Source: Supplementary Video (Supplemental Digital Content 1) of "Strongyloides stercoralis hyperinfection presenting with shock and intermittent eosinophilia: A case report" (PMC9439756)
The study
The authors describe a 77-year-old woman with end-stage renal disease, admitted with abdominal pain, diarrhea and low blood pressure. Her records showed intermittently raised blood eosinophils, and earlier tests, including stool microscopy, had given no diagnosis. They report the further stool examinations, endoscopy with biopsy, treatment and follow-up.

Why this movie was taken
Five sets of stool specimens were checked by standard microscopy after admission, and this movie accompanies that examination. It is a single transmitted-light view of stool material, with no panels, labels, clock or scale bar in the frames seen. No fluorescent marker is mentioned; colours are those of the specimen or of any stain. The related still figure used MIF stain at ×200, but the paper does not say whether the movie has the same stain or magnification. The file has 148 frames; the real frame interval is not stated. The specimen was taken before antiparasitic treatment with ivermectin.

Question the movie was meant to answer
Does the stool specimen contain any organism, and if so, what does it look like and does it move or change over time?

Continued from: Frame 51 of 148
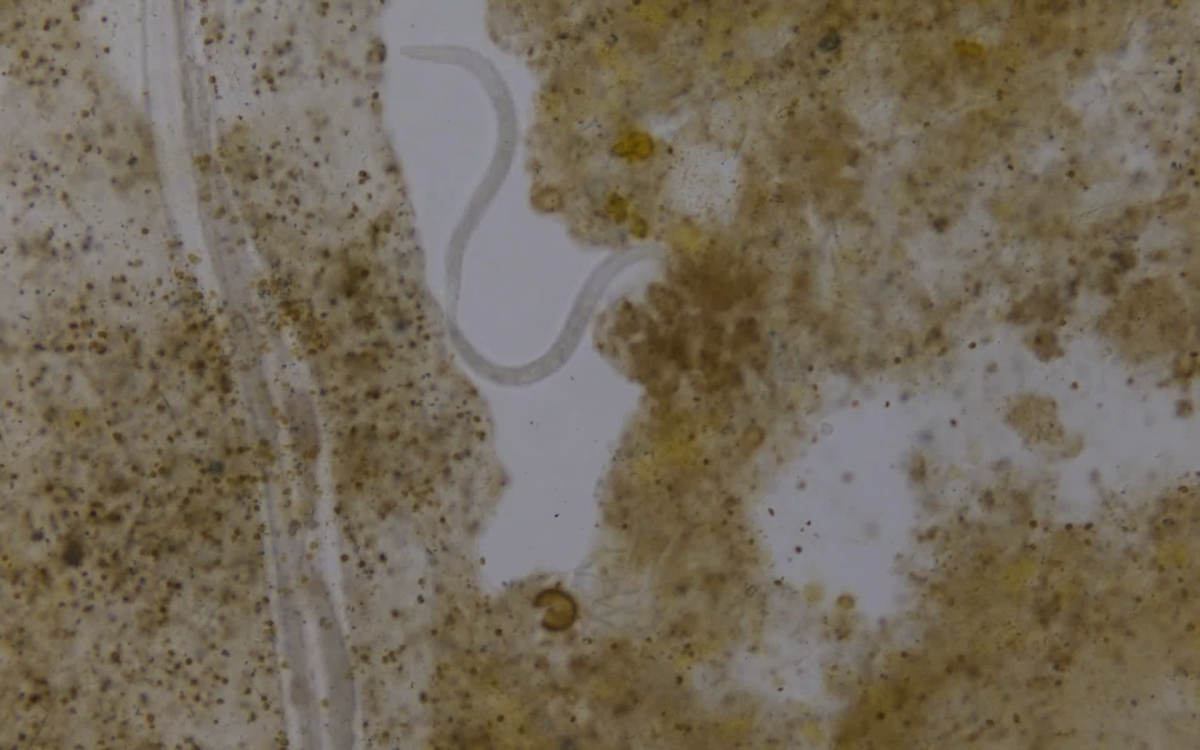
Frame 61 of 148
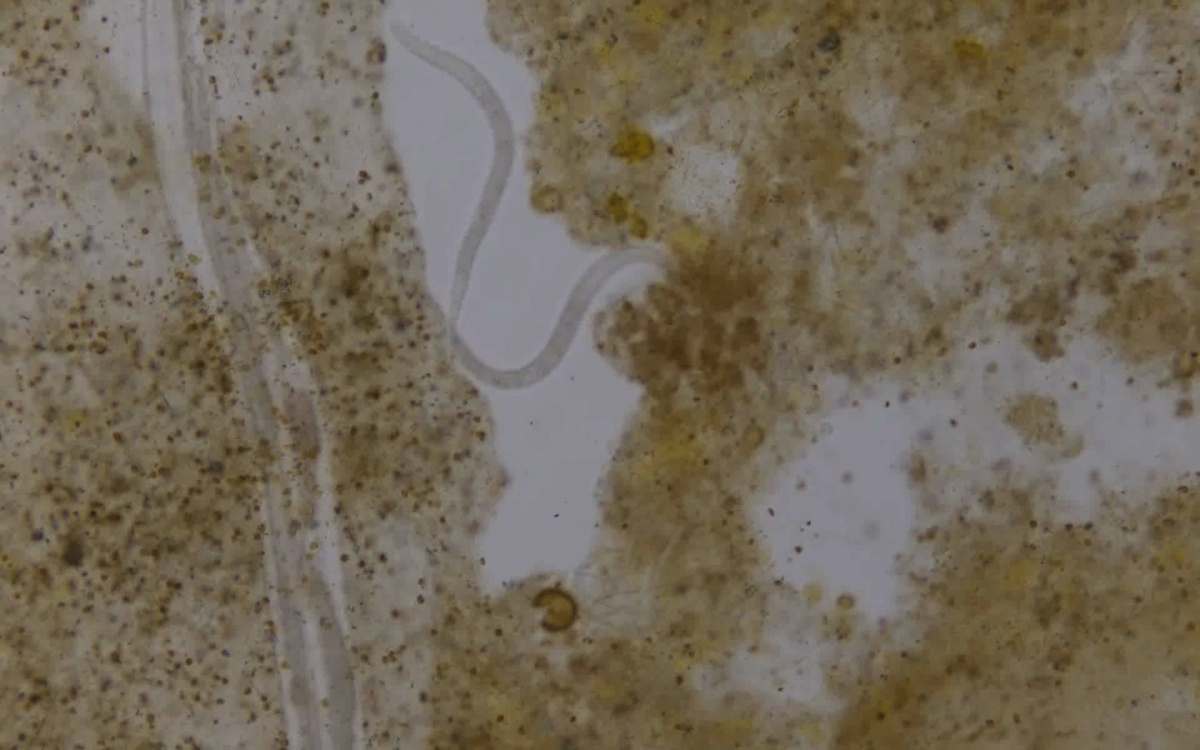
The upper animal stops reaching across the gap and instead swings its leading end, in what looks like steering rather than advance. Over these frames the hooked end gradually uncurls and sweeps toward the upper opening of the gap by a little over a body width, while the arm near its fine tip also straightens. The tip itself stays at the pinched junction with its neighbour, so there is no crawling here.

Muscle contracting on the outer side of the hook could open it, but relaxation of the inner muscle, with the pressurised body and elastic cuticle springing straight, would look much the same at this slow pace. The moving end is probably the head, since its pale front stretch suggests an oesophagus and nematodes often swing the head when exploring.

The lower animal makes only a slight adjustment to its U, but its end by the brown clump begins to curl down toward the clump by roughly a third of a body width. It does this in its own time, not with its neighbour's swing, so it is probably starting a new bend there. The needle-like taper above the junction now stands out more clearly, again favouring two animals in contact.

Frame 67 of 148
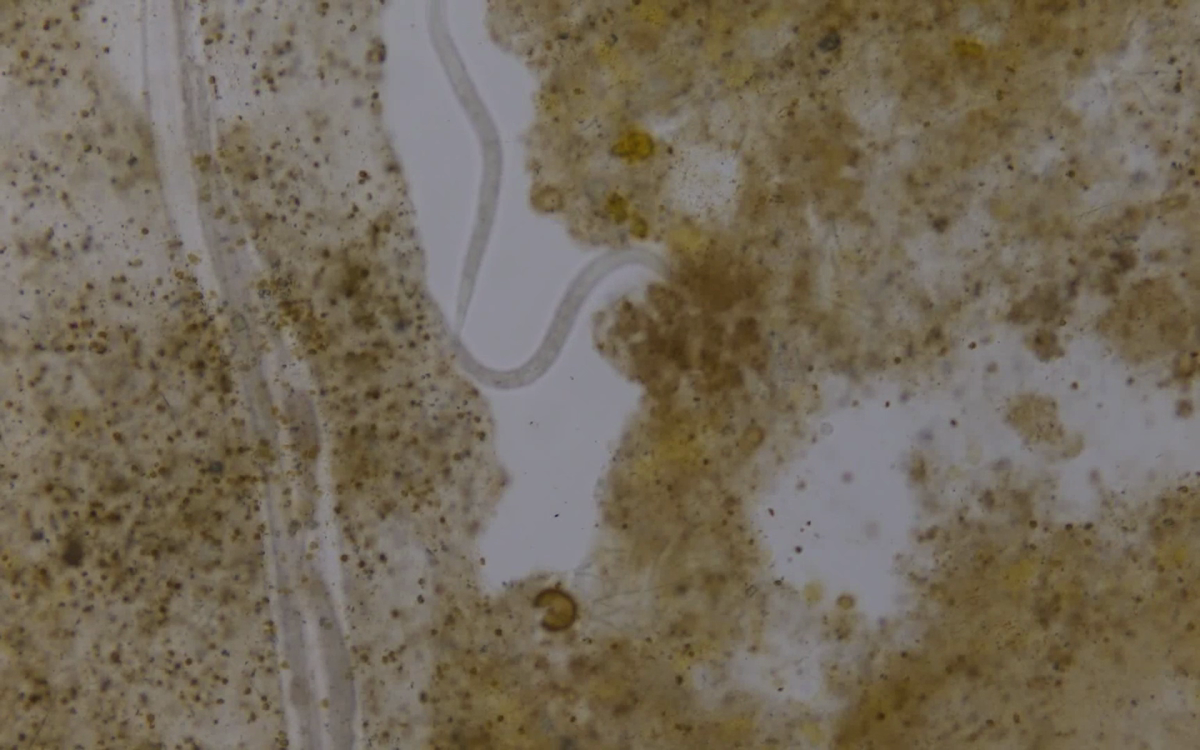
The upper animal carries its swing through and straightens toward the upper opening of the gap. Its leading end moves from beside the debris edge to beyond the top of the view, while its main bend becomes shallower and shifts about half a body width inward. The change builds steadily across the interval, as expected if muscle tone on the inside of the curve falls, muscle on the outside contracts, or both, with the pressurised body and elastic cuticle helping it straighten.

Uncurling alone could account for the longer reach. The fine tip slides only about half a body width along the junction, so this is at most a hint that the body is being drawn forward. Since the probable head is now out of view, its next move cannot be judged.

The lower animal keeps its U but goes on curling its end by the brown clump, which now points down at the clump instead of out into the residue. That end drops by nearly half a body width and the arm beside it eases inward. One-sided muscle contraction there would start the next opposite bend, and a wave that begins at the clump side suggests that the head lies there. This independent move again favours two touching larvae, though their contact point still hides the lower one's far end.

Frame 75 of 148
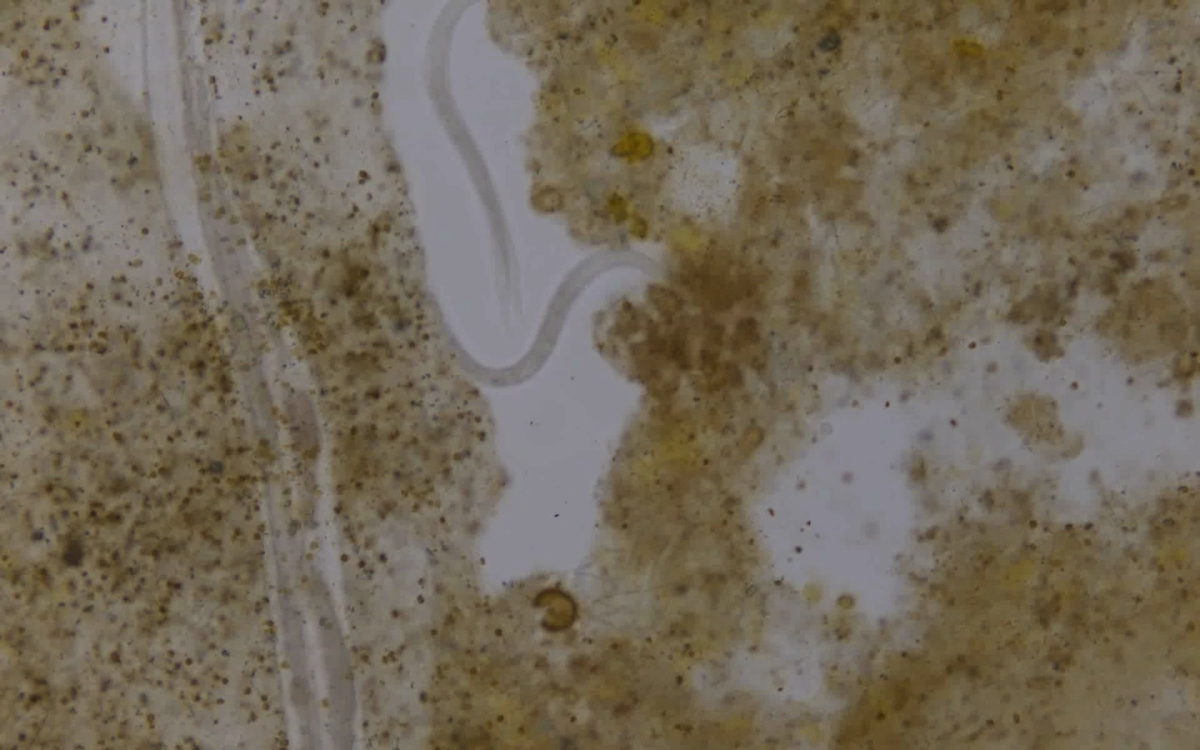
The upper animal lifts its fine tip off its neighbour and swings it across the open fluid, while a new, oppositely directed bend appears nearer the probable head. The tip comes free early and then sweeps faster, covering about two body widths by the end. Meanwhile the old bend flattens tailward as the visible upper body curves the other way and back toward the debris.

This sequence fits dorsal and ventral muscle taking turns, with the new bend following the old one toward the tail, as in nematode undulation. The tip retreats hardly at all along the body's length, so the wave produces little visible advance, perhaps because open fluid offers little to push against.

The junction was only contact: the tip now ends freely, and the lower animal's outline continues separately along the debris edge. This very strongly supports two animals. The lower one keeps its U after release, so it was not being held there by the tip.

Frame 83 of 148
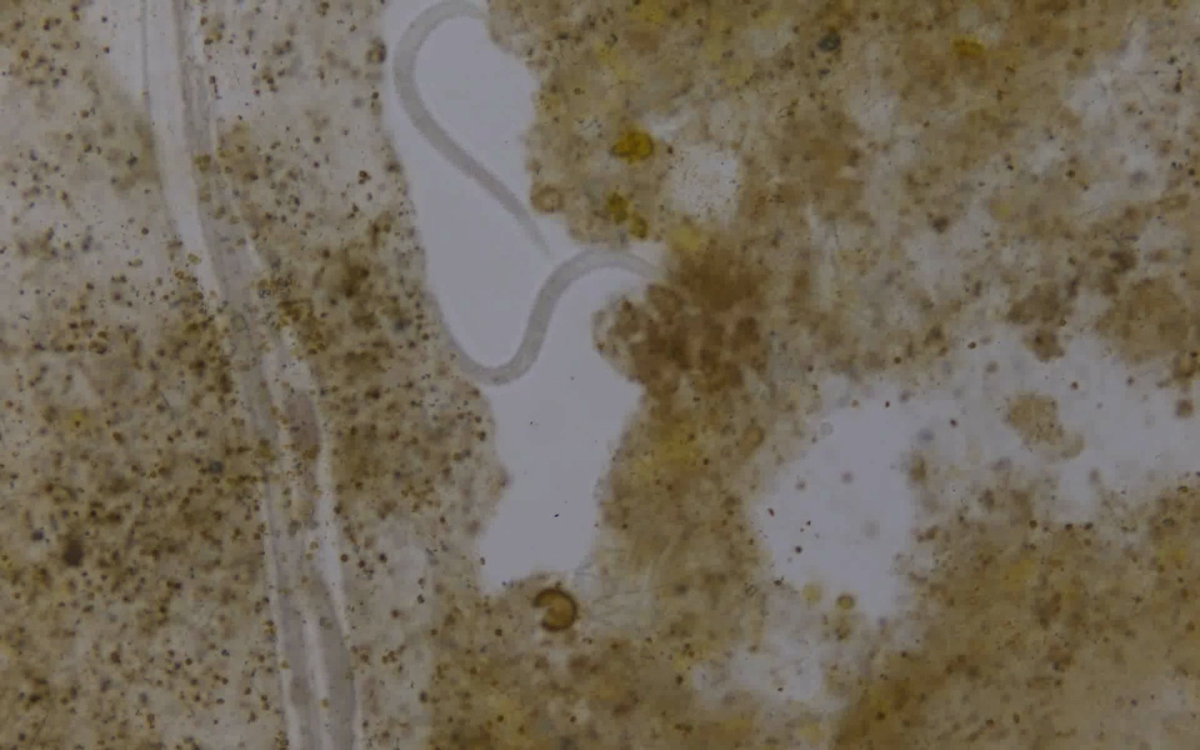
The upper animal deepens its new bend and carries its tail across the gap, so the undulation begun earlier continues. Its fine tip sweeps about three body widths over to the neighbour's crest, fastest in the first few frames. The bend nearer the probable head rounds into a hook and pushes a body width or more toward the opposite debris edge. The old opposite curve has almost straightened, probably because muscle shortens on the inside of the hook while tension there eases.

The visible body length hardly changes, so the tip's retreat mostly reflects bending; any advance into the debris is unproven. The arch is back in view, but the presumed head lies at or beneath the residue, where it could gain purchase.

The lower animal makes a clear move of its own: its arm leans roughly three-quarters of a body width into the gap while its end at the clump stays put. It leans toward the approaching tip, the wrong direction for a simple push. Instead, the downward curl that formed beside the clump is spreading along the body as a rounded crest, as a muscle wave starting from that end would do.

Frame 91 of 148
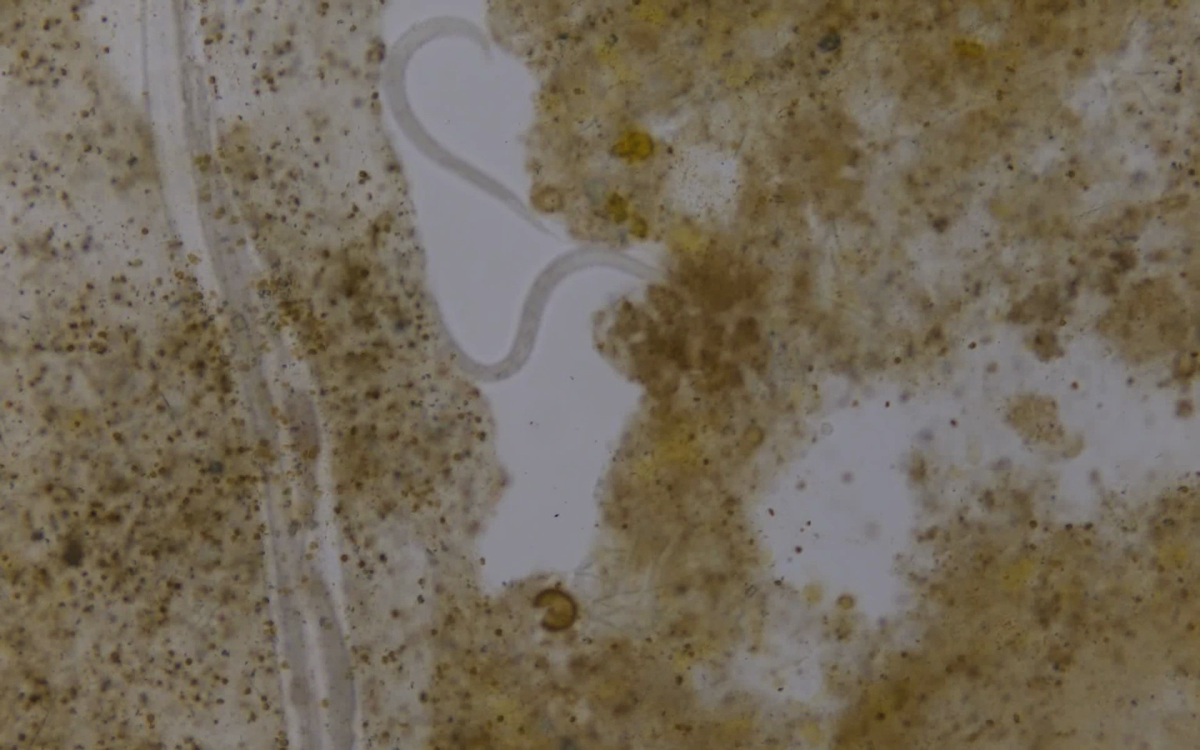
The upper animal draws its tail up against the debris and pulls its front hook down into the gap, as the newer bend passes tailward. The curve of the hook now extends into the tail arm, whose remaining opposite curve is nearly gone. The fine tip swings back toward the residue by about a body width, while the arch gradually sinks by a similar amount. One-sided muscle shortening spreading from the hook would do this.

The presumed head now seems to end just inside the gap, so my earlier idea that it might gain purchase in the residue looks wrong. The arch sinks because the curve tightens, not because the animal backs out: granules in the rear half move about a body width toward the head at the same time. With both ends apparently visible, its length is very roughly 15–20 widths. Published *S. stercoralis* proportions are about 14–15 widths for rhabditiform larvae, about 24 for autoinfective filariform larvae and about 36 for infective ones (PMC11784425), so rhabditiform fits better; the faint ends make this tentative.

The lower animal's arm leans about another half body width into the gap with its end held, as its crest keeps moving away from the clump.

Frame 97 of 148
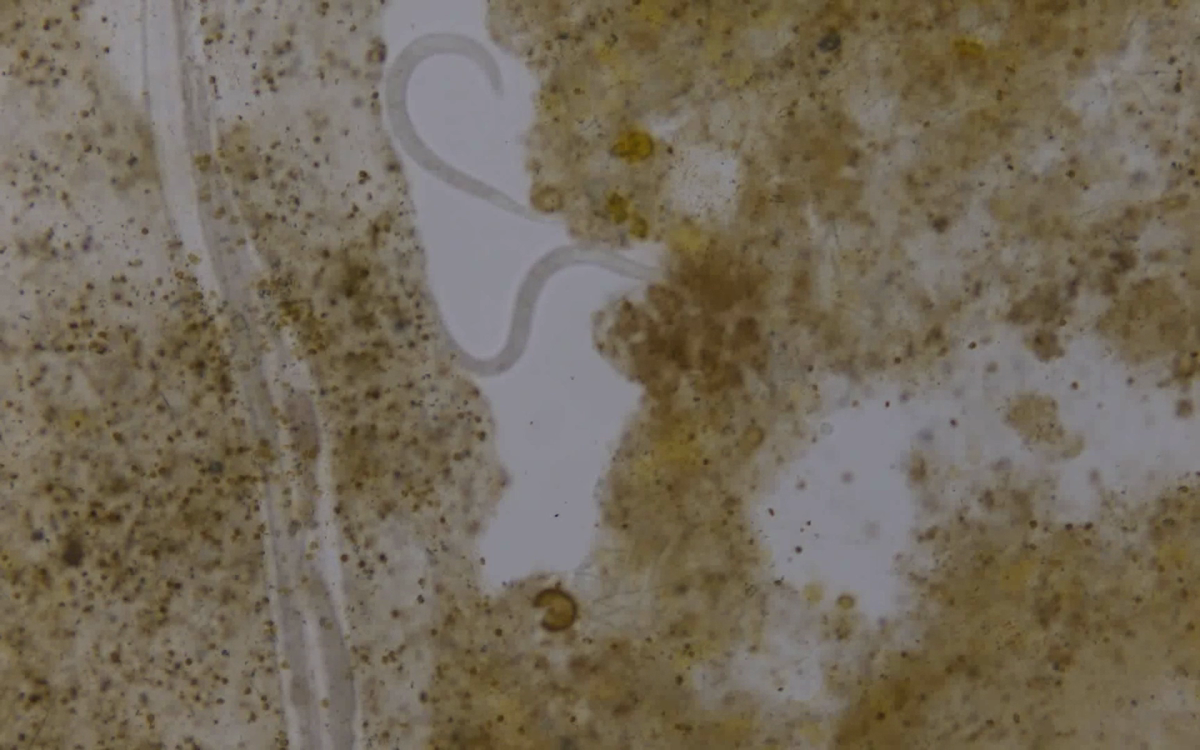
The upper animal now curls in one direction along nearly its whole length, because the bend that began near the presumed head has spread almost to the tail. Its leading end hooks about one and a half body widths further into the open gap while the arch sinks by nearly a width. The tail arm sags behind it and its fine tip turns up flat against the residue. The change is gradual, as expected if muscle along the inner side is shortening from front to back while the opposite side relaxes. Granules along the rear still move toward the head, so the outward turn of the tip is curling, not backing.

The leading end now clearly lies free and looks blunter than the tail. Its pale front stretch ends at about 27% of the body length, where the granular stretch begins. If that border is the end of the oesophagus, it matches the 30% known for rhabditiform *S. stercoralis* larvae rather than the 42–52% of filariform ones (PMC11784425). Together with a length of about 17 widths, this makes rhabditiform the better reading, though the organ itself is not sharply seen.

The lower animal keeps leaning into the gap by about half a width and its trough rises slightly, with its end at the clump held, so its own slow wave continues.

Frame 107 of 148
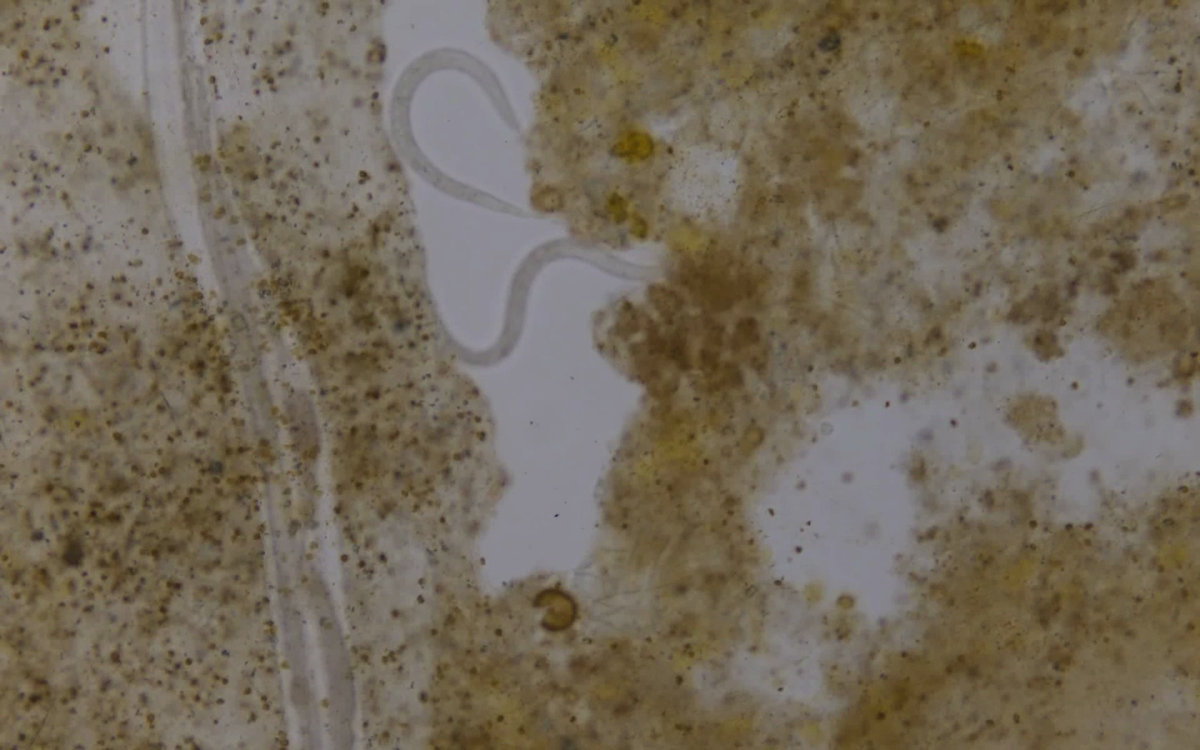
The upper animal opens its front hook and extends its leading end to the debris edge, while keeping the rest of its body curled in the same direction. That end travels steadily, by about one and a half to two body widths, and the arch sinks by roughly half a width. The fine tip stays almost where it was, while granules in the rear half creep about half a width toward the head. Inner-side muscle is probably relaxing near the front while tension persists further back, letting internal pressure and the elastic cuticle straighten this stretch. Contact with residue might give it purchase, but no clear pull follows yet.

The leading end now shows a narrow taper, so I was too quick to call it blunt at frame 97. The pale, oesophagus-like stretch behind it is now the better reason to call it the head.

The lower animal's crest and arm lean about another third to half a width into the gap and its trough rises similarly, with the clump end nearly fixed. Its pale stretch, about as long as its neighbour's, lies next to the clump, so its head is probably at that end, where its bends also begin. This slow trend, with specks still stationary, again suggests its own muscle activity.

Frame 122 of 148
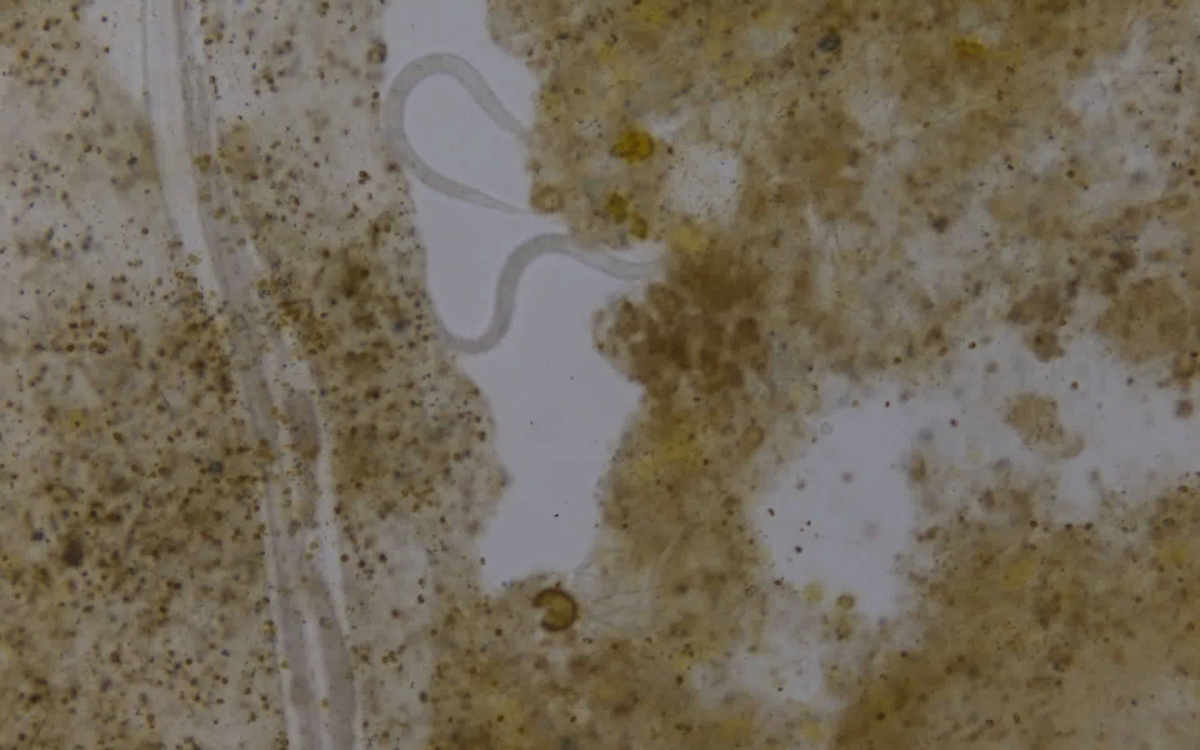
The upper animal now slides slightly along its own length, pushing its leading end in or under the residue while its body follows. The fine taper that rested at the debris edge is no longer visible and a wider part of the body meets the edge. Granules along the body show the size of the slide: about a third to half a body width toward the head, with the tail drawing along the debris behind them. The front arm straightens and the arch barely moves, as if muscle relaxes on its inner side while the curled rear holds its tone. Residue could supply the purchase that open fluid lacked. This supports head-first crawling, with the pale, oesophagus-like stretch in front, although no mouth is resolved.

The lower animal continues its slow change. Its arm leans another half width or more, its trough rises by about half, and its crest rounds as the stretch toward the clump end sags into a new, opposite bend. With no contact from its neighbour, its own muscle is the best explanation.

